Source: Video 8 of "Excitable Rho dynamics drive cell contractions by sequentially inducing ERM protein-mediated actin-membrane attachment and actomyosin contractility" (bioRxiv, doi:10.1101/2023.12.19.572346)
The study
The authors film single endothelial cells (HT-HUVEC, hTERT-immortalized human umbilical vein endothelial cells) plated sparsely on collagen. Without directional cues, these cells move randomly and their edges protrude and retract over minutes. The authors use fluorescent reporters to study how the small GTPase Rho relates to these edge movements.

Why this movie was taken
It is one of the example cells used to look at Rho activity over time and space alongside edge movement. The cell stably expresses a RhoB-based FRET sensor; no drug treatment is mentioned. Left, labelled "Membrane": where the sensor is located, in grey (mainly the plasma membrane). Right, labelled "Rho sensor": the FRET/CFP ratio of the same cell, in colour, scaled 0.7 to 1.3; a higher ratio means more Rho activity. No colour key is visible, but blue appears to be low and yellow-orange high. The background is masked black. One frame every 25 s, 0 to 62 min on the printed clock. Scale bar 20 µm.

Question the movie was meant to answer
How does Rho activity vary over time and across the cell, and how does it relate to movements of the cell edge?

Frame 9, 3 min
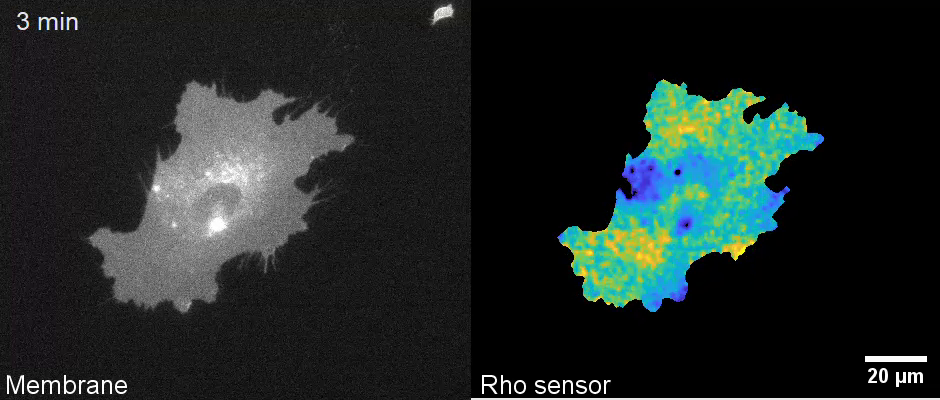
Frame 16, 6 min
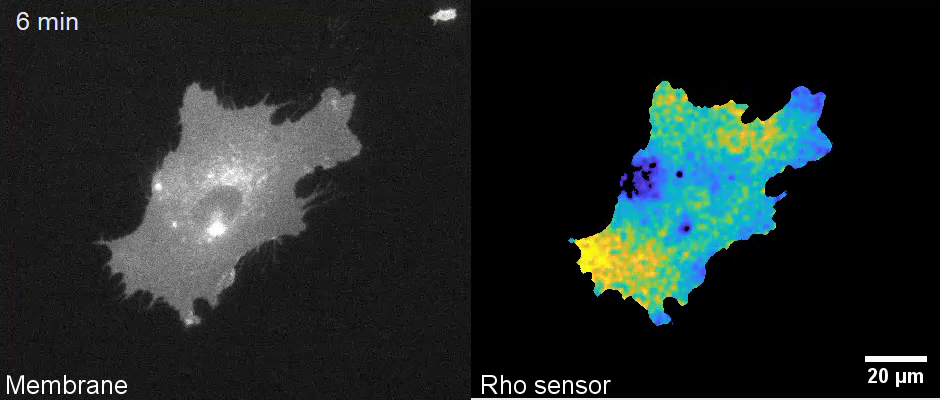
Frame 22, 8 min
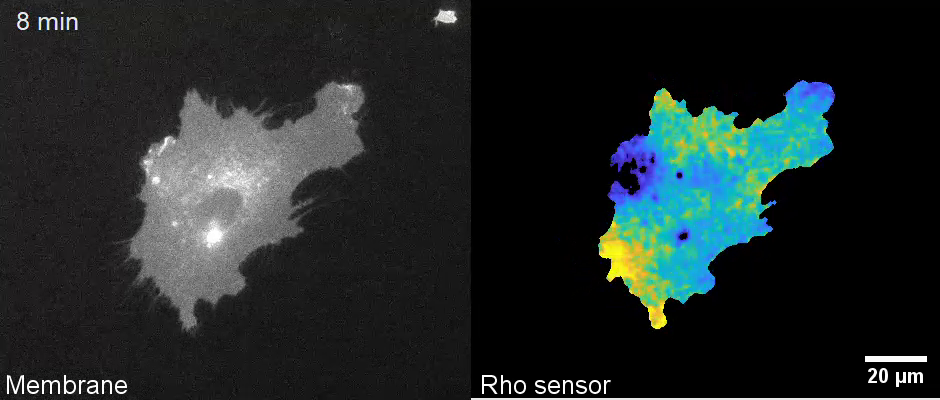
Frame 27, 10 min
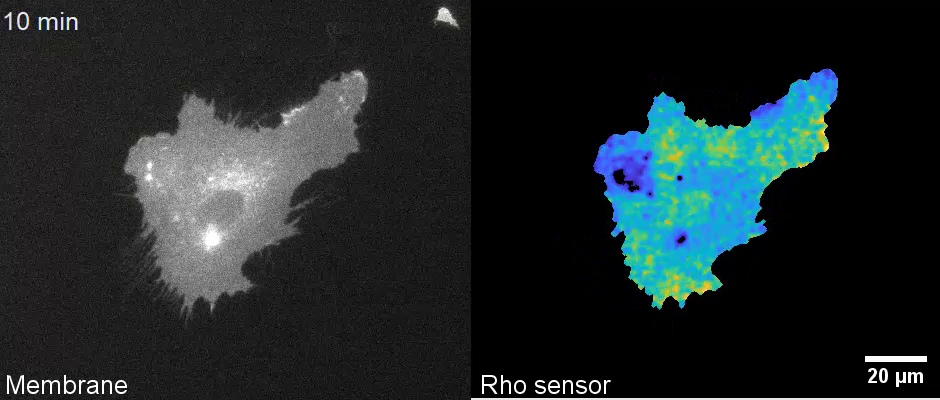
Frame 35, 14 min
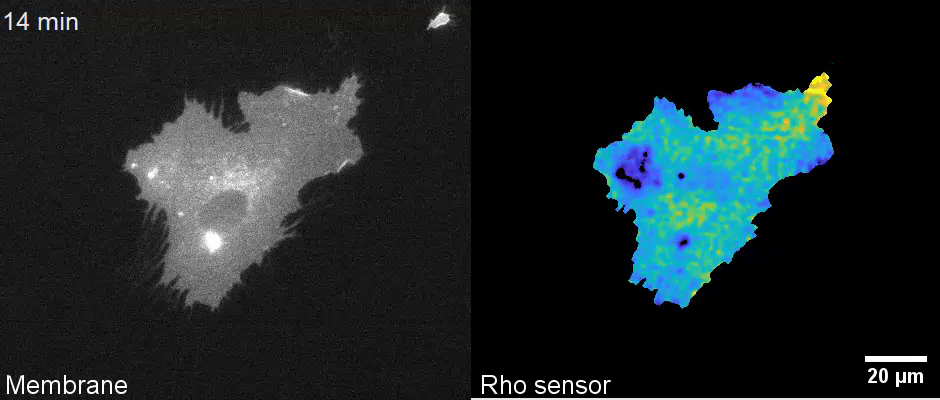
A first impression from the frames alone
Rho pulses seem to start as broad interior or basal patches, then move outward and sharpen at the edge or tip. The frames show the same spatial order at several sites. In the lower lobe a broad patch (3-4 min) concentrates at the outer end (6-7 min), then at the margin (8 min). In the corner lobe Rho rises in the base and body while the tip stays low (28-29 min), fills the lobe by 31 min, and remains highest in the spike at 33-34 min. In the upper corner spike the base is high and the tip low at 49 min, the tip is high by 51-52 min, and by 54 min mainly the tip remains. The puncta-side corner (33-37 min) and the flank (42-46 min) also narrow from patch to rim. The notes describe each case by its timing but not as one outward-moving pattern. Inference: an outward-travelling activation, or activation followed by shut-off from the interior side, could explain why retraction lags the first Rho rise. In the spike and corner lobe the tip was nearly stationary or still edging out while Rho moved into it, so an edge retreating into a fixed patch does not fully explain it.

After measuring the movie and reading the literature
Rho signal seems to spread outward before retraction
Before part of a cell's edge pulls back, Rho activity sometimes rises inside first and reaches the edge later, as the authors already report, but in this cell a clear outward front was seen at only one of five named sites.

The test that a general outward pulse needs came out against it. In automated retraction events from four RhoB cells, the interior does not lead the edge by more than shuffled events do, in 0 of 4 cells and at none of 6, 9 or 12 um. The same method recovers an inserted lead. This does not exclude outward spread in single events.

One site does show it. In the lower lobe the ratio passes 1.08 deep inside at frame 2 and at the margin by frames 9-10, while the edge hardly moves. Edge motion cannot explain that onset. The other four sites differ. The corner lobe lights up in mid-lobe and spreads both ways. The upper spike fills within one or two frames, tip brighter than shaft. Strong activity on the flank begins at the rim and moves inward. The puncta corner has no clear order.

The narrowing from patch to rim is real, but only the puncta corner shows a clear outward move of the inner boundary. Elsewhere most of it comes from the edge moving in.

Why does it look outward? The edge starts lower than the interior in 103 of 115 strong events and rises by more in 107 of 115, although these events were chosen for a strong edge rise. In events that cross both a low and a high threshold, order shifts towards edge-first at the high one in 34 of 37 in substrate coordinates, with a full reversal in 24; in the edge frame it shifts in 31 of 44 and reverses in 19. An unpaired version was less uniform: V4 stayed interior-first in the edge frame and V7 was edge-first throughout in the substrate frame. A gradient of baseline and amplitude is enough to give this, but a wave with such a gradient would shift too. Interior-first switch-off, the reader's alternative, is only suggestive (p 0.053-0.13).

The main idea is in the source. The authors write that RhoB sensor activity visually propagated from interior to edge before retraction, and show it in Fig. 3b and Video 7. Fig. 4a and Fig. 5d also show a patch that fills the lobe or narrows to a rim. Their depth comparison of one event gives nearly coincident traces to 8.13 um. The published version repeats the sentence.

What is seen: one outward front, one two-way spread, and a threshold-dependent order in these four cells. What is untested: the cause. What is left as new is a caution about reading direction from a colour scale. Unclipped ratios from many cells would be needed to go further.

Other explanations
A. Outward wave at every pulse: about 0.1. For: lower lobe, V7 by eye. Against: 4 of 5 sites are not simply outward; no lead above shuffle in 0 of 4 cells. For the lower lobe alone: about 0.6.
B. Edge retreating into a fixed patch, for the whole pattern: about 0.15. For: late phase, peak moves in with the edge at 5 of 5 sites. Against: lower lobe edge is nearly still during the onset; corner and spike edges are still or advancing when Rho enters.
C. Optical or display artefact: about 0.05. For: 1-2 px yellow rim, clipping at 1.3, geometric bias for the RhoA probes. Against: pulses are many um wide and transient, and absent in the similar dark-blue upper prong (frames 117-128).
D. Late end of protrusion-linked low Rho at the tip, so that a boundary only appears to move: about 0.05 as a separate cause; not separable from the mixture here.

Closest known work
Nearest: PMC11378911 (passages read), the published source: same cells, states interior-to-edge propagation before retraction. Left as new: only that the apparent order depends on the ratio threshold, and that the lead fails a shuffle test in the four RhoB example movies.
PMC7380942 (passages read): RhoA/Rac waves from leading edge into the body, the opposite direction.
PMC7710677 (passages read): Rho pulses and waves in adherent cortex, not tied to edge retraction in the passages read.
PMC8942371 (passages read): high RhoA-GTP precedes retraction; no outward front in the passages read.
PMC4766498 (passages read): broad RhoA zone in fibroblasts; no outward front in the passages read.
PMC3818223 (abstract opening only).

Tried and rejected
- Population lead as proof of propagation: rejected; 300 shuffles per movie, 0 of 4 RhoB cells above null. The method does recover an inserted 1.25 min lead (1.18-1.20) and a zero lead (-0.03).
- My earlier statement that the interior fades first at all sites: withdrawn; clear at 1 of 5.
- Unpaired threshold comparison mixed different events at each threshold; replaced by the paired test.
- Peak time as a direction measure: rejected (clipping, pixels lost at the edge).
- The first event run gave no output and was rewritten.
- Not possible here: unclipped raw ratios, many cells, a relocation Rho reporter.

